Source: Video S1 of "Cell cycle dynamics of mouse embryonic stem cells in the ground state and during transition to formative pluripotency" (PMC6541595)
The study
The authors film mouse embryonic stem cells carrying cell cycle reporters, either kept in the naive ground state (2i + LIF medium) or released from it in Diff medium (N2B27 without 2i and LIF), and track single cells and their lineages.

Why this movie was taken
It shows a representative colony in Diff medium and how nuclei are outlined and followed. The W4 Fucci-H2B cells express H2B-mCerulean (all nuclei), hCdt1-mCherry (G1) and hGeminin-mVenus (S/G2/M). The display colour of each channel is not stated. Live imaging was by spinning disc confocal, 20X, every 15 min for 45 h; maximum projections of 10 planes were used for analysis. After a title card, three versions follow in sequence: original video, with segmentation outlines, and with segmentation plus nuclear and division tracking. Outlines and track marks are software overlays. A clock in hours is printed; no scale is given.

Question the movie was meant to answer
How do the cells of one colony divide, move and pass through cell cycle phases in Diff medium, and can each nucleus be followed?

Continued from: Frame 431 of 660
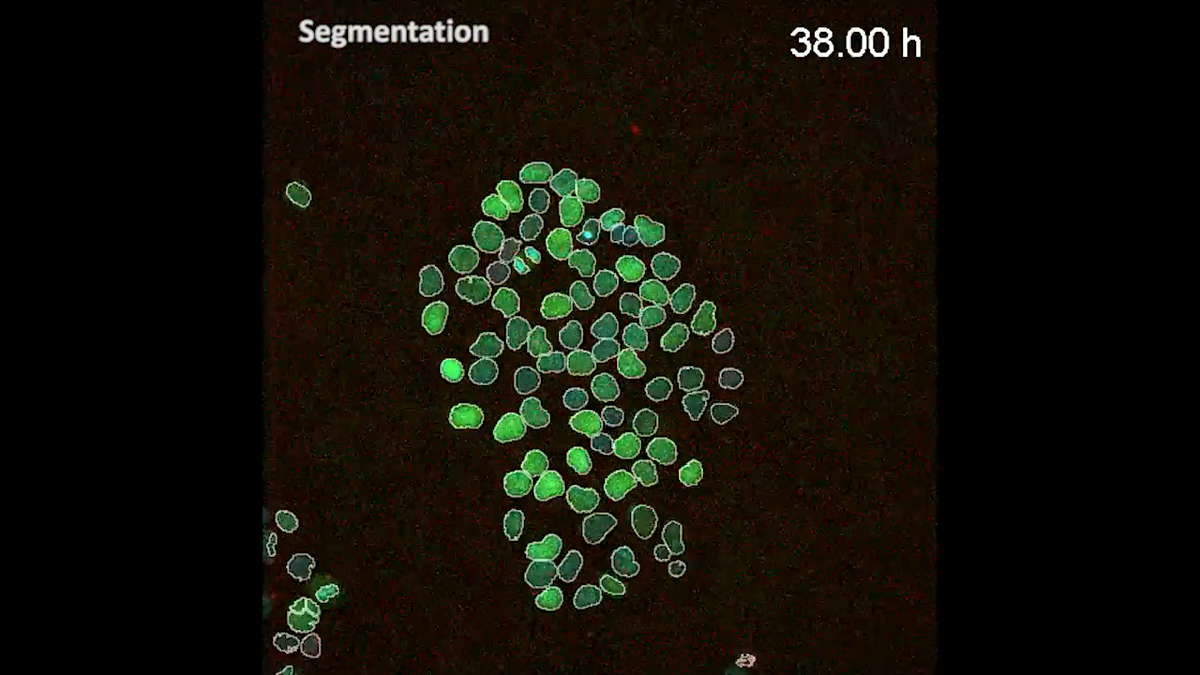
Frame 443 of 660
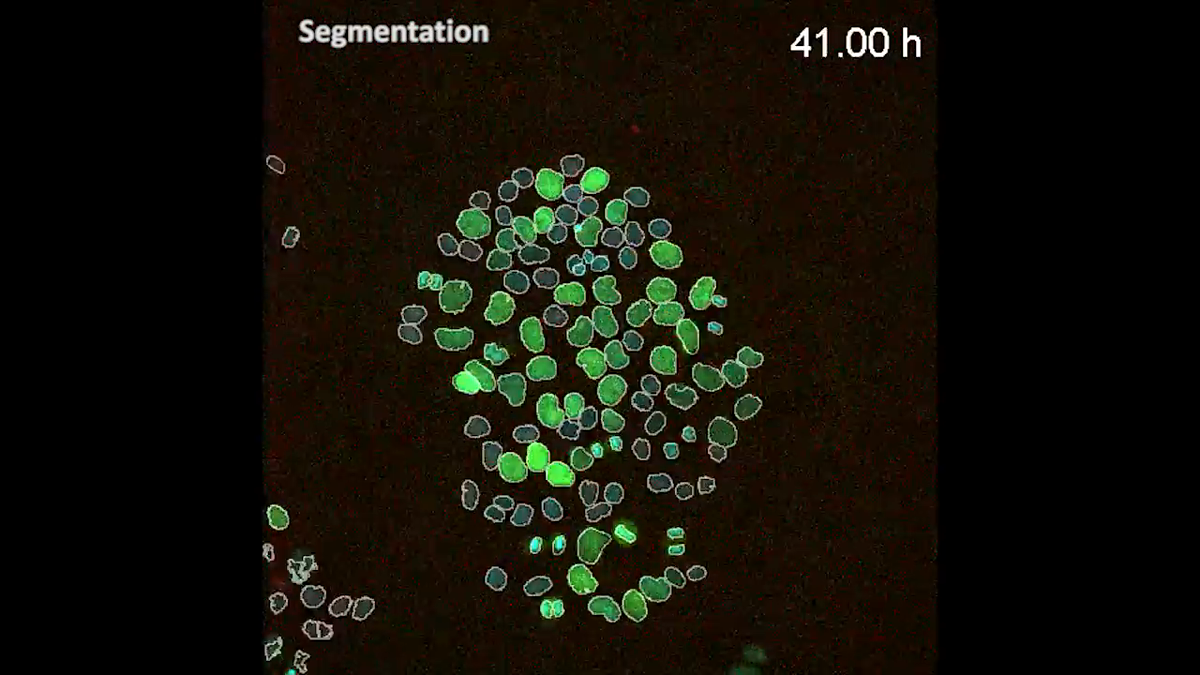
Seen again with outlines, the fourth mitotic wave starts a little earlier than I placed it, and single cells show how quick mitosis is. A left-edge cell has an intact, hGeminin-filled nucleus at 38 h, diffuse hGeminin around it at 38.5 h, as expected once the nuclear envelope breaks down, and two small hGeminin-poor daughters by 39 h. Another edge cell holds a metaphase plate at both 39 and 39.5 h before dividing by 40 h. Mitosis thus takes roughly an hour in a 10-12 h cycle, with APC/C probably clearing hGeminin within about one half-hour step.

Along the right edge, several nuclei dim in hGeminin at 38 h enlarge markedly by 41 h while their hGeminin rises only modestly. They are probably advancing through S/G2 with a weaker reporter signal than their neighbours, so hGeminin brightness alone can misplace a cell's phase.

The lone cell's daughters lie side by side at 40 h and are several nuclear diameters apart by 41 h, strengthening the motility reading. Most divided chromatin is outlined as separate sisters, but the lower-left group remains ragged.

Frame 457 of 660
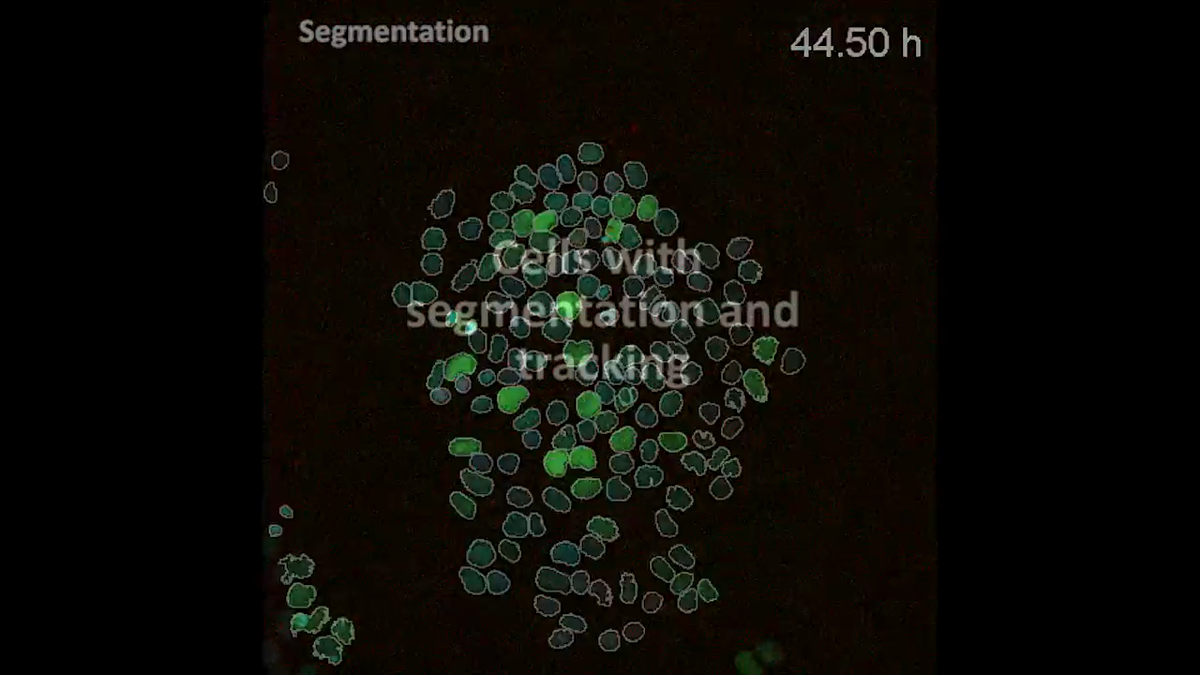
Seen again with outlines, the fourth wave empties the sheet's pool of G2 cells while earlier dividers restart the cycle. Five or so plate-like figures at 41.5 h, then a trickle through 44 h, replace hGeminin-rich nuclei with small, hGeminin-poor daughters. Even close neighbours differ: of three equally bright cells in the lower middle, one reaches metaphase at 44 h while the other two still hold intact, hGeminin-filled nuclei at 44.5 h. A left-edge plate ringed by hGeminin at 44 h becomes separated, hGeminin-poor chromatids by 44.5 h.

The daughters of the delayed migrant now look rounder and less compact, so their chromatin is probably decondensing and they are likelier viable than I suggested.

G1 length seems to vary. Lower-left nuclei gain hGeminin only from about 43 h, roughly 4 h after their burst, and the lone pair still lacks it 4 h after division. That pair also draws closer together again, suggesting wandering rather than steady separation.

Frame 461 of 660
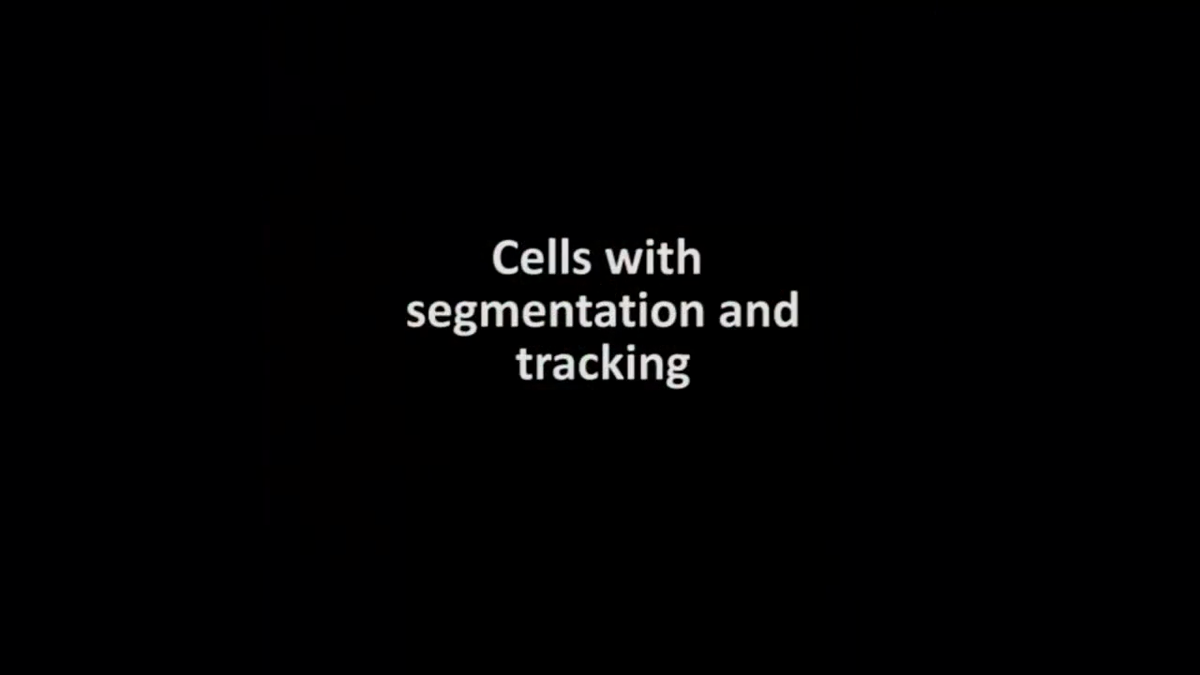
The last half-hour of the outlined pass catches late cells still crossing mitosis. Of the two lower-middle neighbours with intact, hGeminin-filled nuclei at 44.5 h, the left one has an irregular H2B mass with hGeminin spread around it at 45 h. Its chromosomes have probably condensed and its nuclear envelope broken down, while the right one stays round and intact. With the third neighbour at metaphase by 44 h, adjacent cells thus differ by about an hour or more in mitotic entry.

At the left edge above the lower-left group, two tiny, compact H2B bodies at 44.5 h appear as larger nuclei farther apart at 45 h, despite the fade. They are probably new sisters whose chromatin is decondensing as they separate.

The title card then hides all cells, so it adds no biology. The coming tracked pass can test whether related cells share cycle timing and whether the separated pairs are true sisters.

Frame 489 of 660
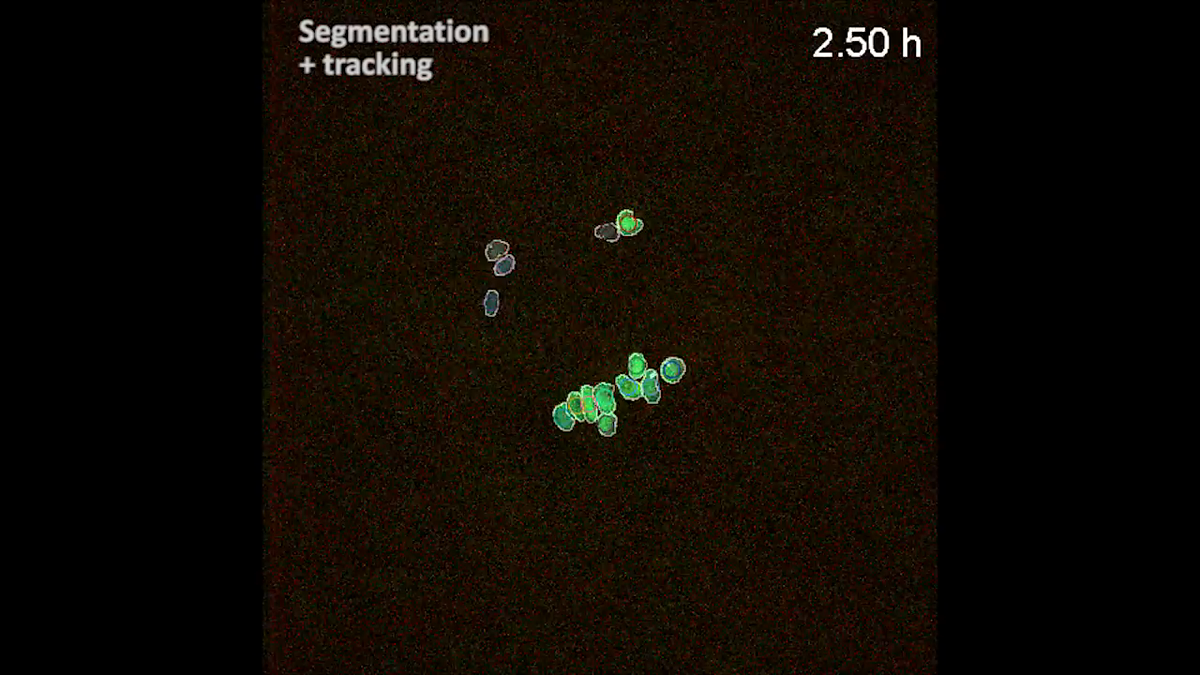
The clock restarts again, so this is the first 2.5 h of the same cells, now with lineage marks. The small left-hand group divides while the main cluster stays in S/G2. A left-hand nucleus that held hGeminin at 0.5 h is replaced by two small H2B-marked nuclei nearly free of it by 1.5 h, and the tracking overlay joins them as sisters. APC/C has probably just cleared their hGeminin.

By 2.5 h these apparent sisters lie farther apart, while a third, hGeminin-poor nucleus seems to have moved down against the upper one. Touching nuclei are therefore not necessarily sisters, which weakens my earlier inferences of kinship from proximity alone.

The dim nucleus beside the upper group's hGeminin-rich cell looks less purely H2B-marked by 2.5 h, perhaps because it is gaining hCdt1 in G1. All nine or ten main-cluster nuclei remain intact and hGeminin-positive; their apparent brightening cannot be read, because the image is fading in.

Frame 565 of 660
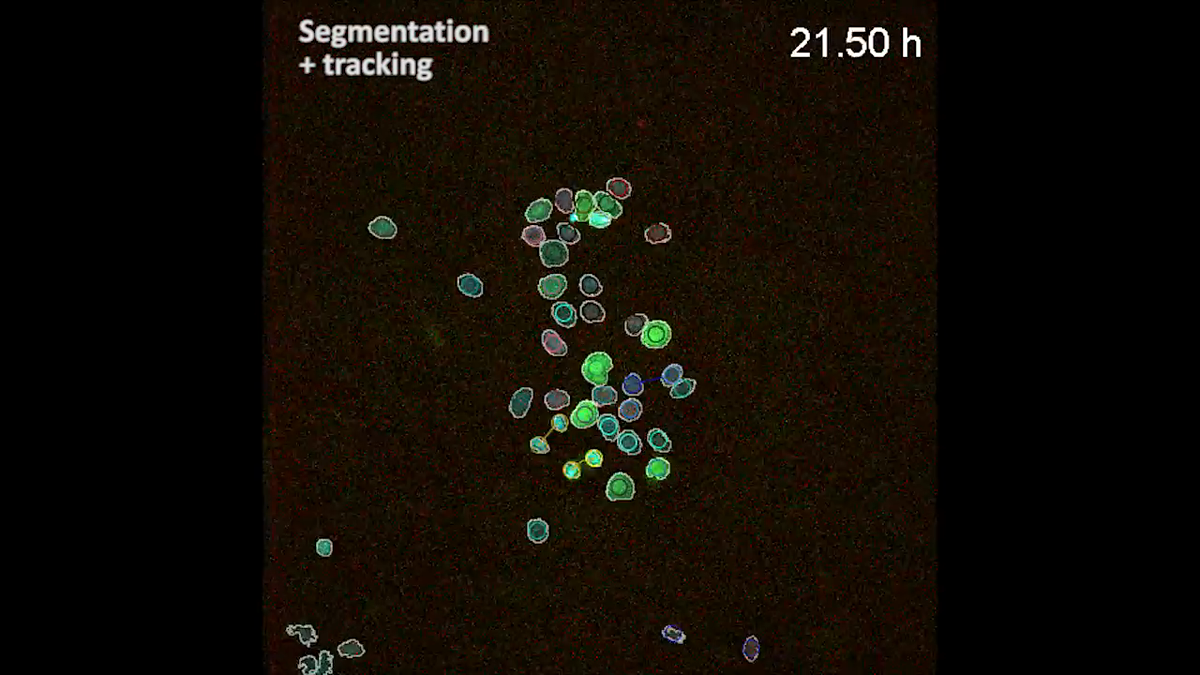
The lineage marks tie scattered cells to common mothers. The hGeminin-rich cell at the main cluster's right end at 2.5 h is replaced by 5.5 h by two same-marked, hGeminin-poor nuclei: one at the cluster edge, the other about five nuclear diameters below, confirming the isolated lower cell as an emigrant daughter. The emigrant divides at about 18.5 h, roughly 14 h after birth, while its staying sister forms a plate at 20.5 h and has two daughters by 21 h, so relatives can drift apart in timing as well as place.

Other relatives stay in step. A late, hGeminin-rich cell at 8.5 h yields two low-hGeminin nuclei by 12 h, and two similarly marked newborn pairs follow at 21.5 h. Cycle timing is probably partly inherited, although a shared neighbourhood could contribute.

One upper cell, born at about 8 h when a lone cell divides beside the group, reaches metaphase at 18.5 h and has a linked daughter pair at 19 h, directly giving a cycle of about 11 h. Cycles in this period thus range from about 11 to 16.5 h.

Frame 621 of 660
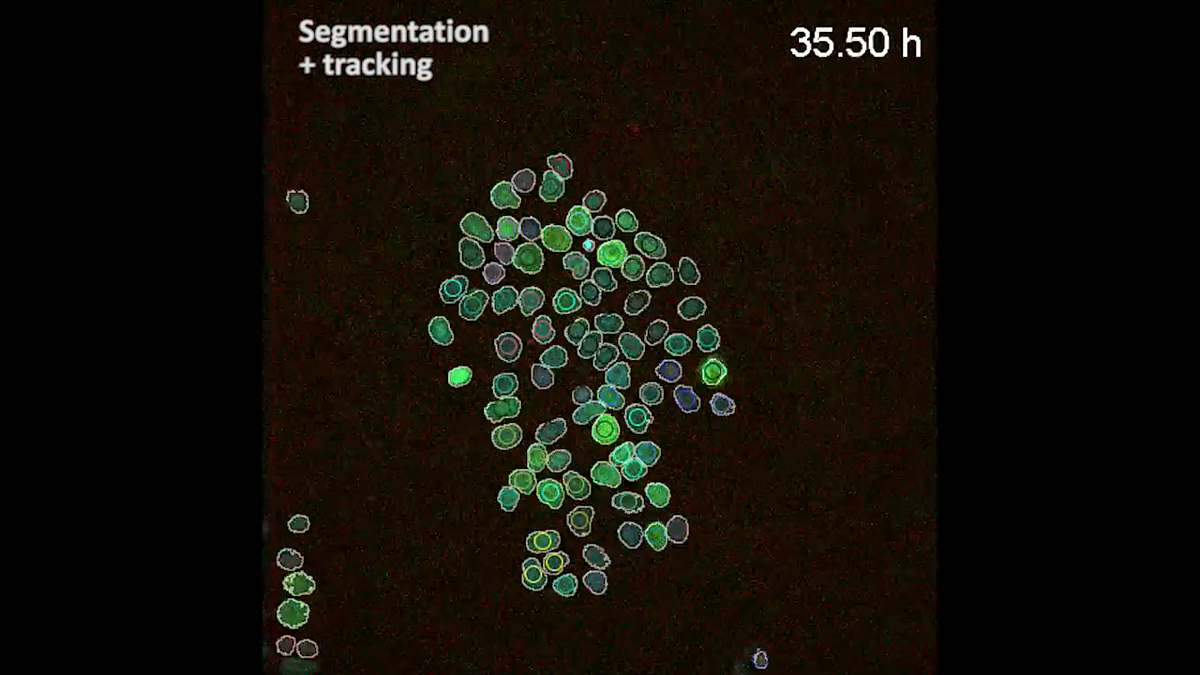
The lineage marks now connect whole cycles across the third wave. One left-middle cell, low in hGeminin at 23.5 h, fills with it by 26.5 h, still holds it at 30.5 h and is replaced by two hGeminin-poor, same-marked nuclei at 33.5 h. These have moved apart by 35.5 h.

Kinship keeps timing only loosely aligned. Of the similarly marked families newborn at 21.5 h, one already has a linked daughter pair at 30.5 h, while the other still holds strong hGeminin low in the sheet and yields small nuclei there by 33.5 h. Cycles of about 9-12 h thus drift apart within a generation. Many relatives nevertheless stay neighbours, so cohesion and limited mixing probably help make timing patchy.

The compact hGeminin-positive cell on the left starts moving after 30.5 h, lies partway to the sheet at 33.5 h and nearly reaches its edge by 35.5 h. It moves while still full of hGeminin, so it is a living S/G2 cell.

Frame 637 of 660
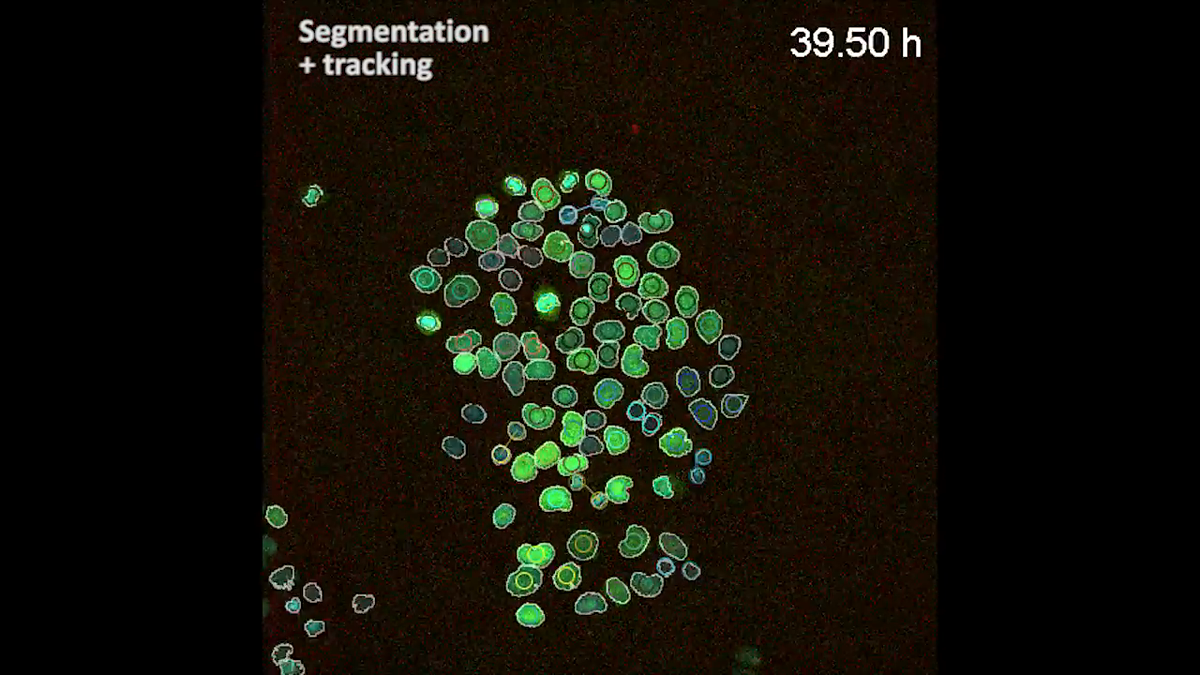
The sheet turns over from S/G2 into its fourth mitotic wave, and following late dividers through tracking gives a better bound on G1. The hGeminin-rich middle cell of 35.5 h is replaced by two touching, hGeminin-poor nuclei by 36.5 h, and a right-edge cell apparently in mitosis likewise leaves a pair. Both pairs still lack strong hGeminin at 39.5 h, so G1, or very early S, can last at least 3 h here.

Three right-edge nuclei with the same lineage mark also stay dim in hGeminin while most of the sheet fills, yet they enlarge like cells copying their genome. They may carry a weaker reporter rather than being held in G1, and the family resemblance would fit an inherited expression level. The similarly marked family at the bottom fills unevenly.

The migrating hGeminin-rich cell now touches the sheet, still undivided; the sheet's spread probably helped close the gap.

From 37.5 h the compact H2B body is outlined together with a dim nucleus and stays over it as that nucleus gains hGeminin by 39.5 h. This cell may have engulfed it, but overlap in projection could look the same.

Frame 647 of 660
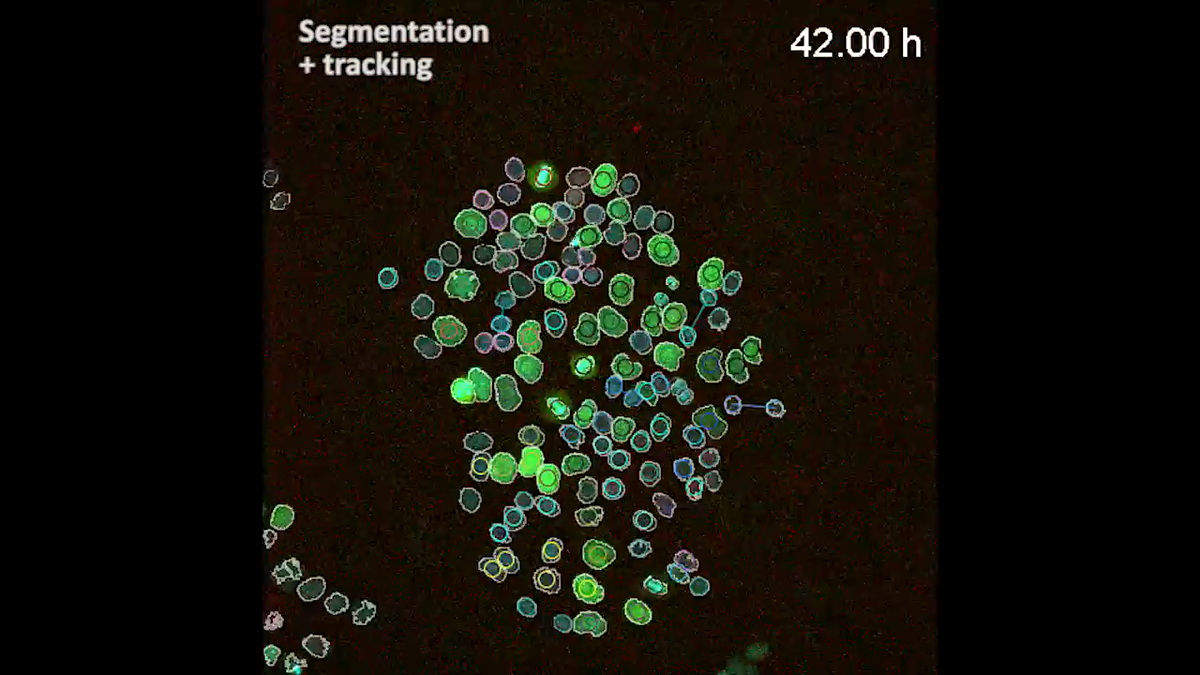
The fourth wave now empties the G2 pool mainly in the lower half of the sheet, and the lineage marks show relatives dividing in loose succession. In the bottom family, one hGeminin-rich cell is replaced by a linked, hGeminin-poor pair by 40.5 h and a second by 41.5 h, while a similarly marked cell is still full of hGeminin at 42 h. Kin are thus spread over at least an hour or so, supporting shared but drifting cycle timing.

A central cell with condensed H2B and surrounding hGeminin at 39.5 h becomes a linked pair by 40 h, again fitting rapid APC/C clearance at mitotic exit. New plates in the middle at 42 h show the wave reaching there later.

One of the dim right-edge relatives divides at about 41.5 h, and its linked daughters are several nuclear diameters apart by 42 h; the other two are now large, with modest hGeminin. The dim cell was evidently in G2, so in this family weak hGeminin reflects reporter level rather than a slow phase. The migrant beside the sheet remains undivided and hGeminin-rich.

The nucleus under the compact H2B body gains strong hGeminin and is deeply notched where the body sits at 41-41.5 h, which fits an engulfed corpse pressing on it better than chance overlap.

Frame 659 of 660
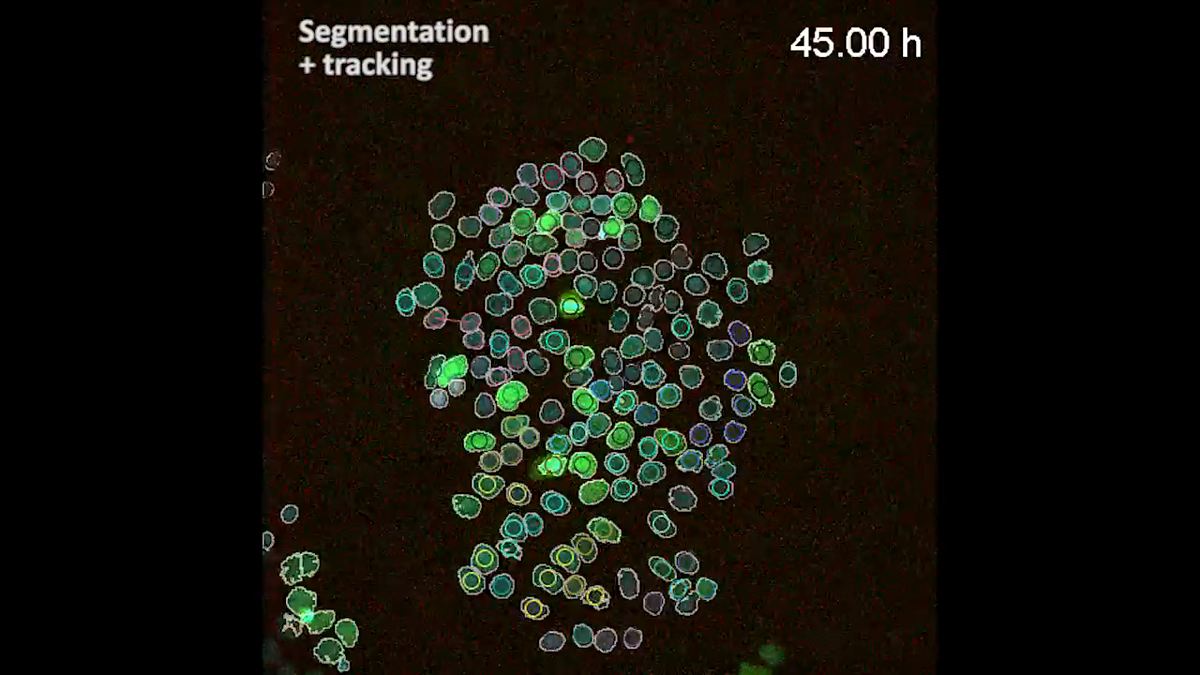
The fourth wave runs down to its last G2 cells, and the lineage marks time how far relatives drift. Of two same-marked, hGeminin-rich cells on the left, one forms a metaphase plate at 43 h and leaves a linked pair by 43.5 h; the other reaches that stage at 44 h and its daughters are well apart by 45 h. Kin thus differ by about an hour. The migrant finally divides on contact with the sheet: a compact plate at 42.5 h, two bodies by 43 h, then rounder hGeminin-poor nuclei, so its long S/G2 ended in apparently successful mitosis.

The two remaining dim right-edge relatives reach mitosis at about 43 h and leave small newborn pairs by 43.5 h. Born at about 32.5-33 h, this family has cycles of about 9-10 h, so a weak hGeminin signal here does not mean a slow cell.

The notched nucleus beside the compact H2B body enters mitosis at about 42.5 h and separates its chromatids by 43 h, with the body still close by; carrying it does not prevent division.

Bottom-family daughters born around 40-41 h regain hGeminin by 45 h, while two middle cells are just entering mitosis. The colony thus ends asynchronous, with most sheet nuclei still followable.

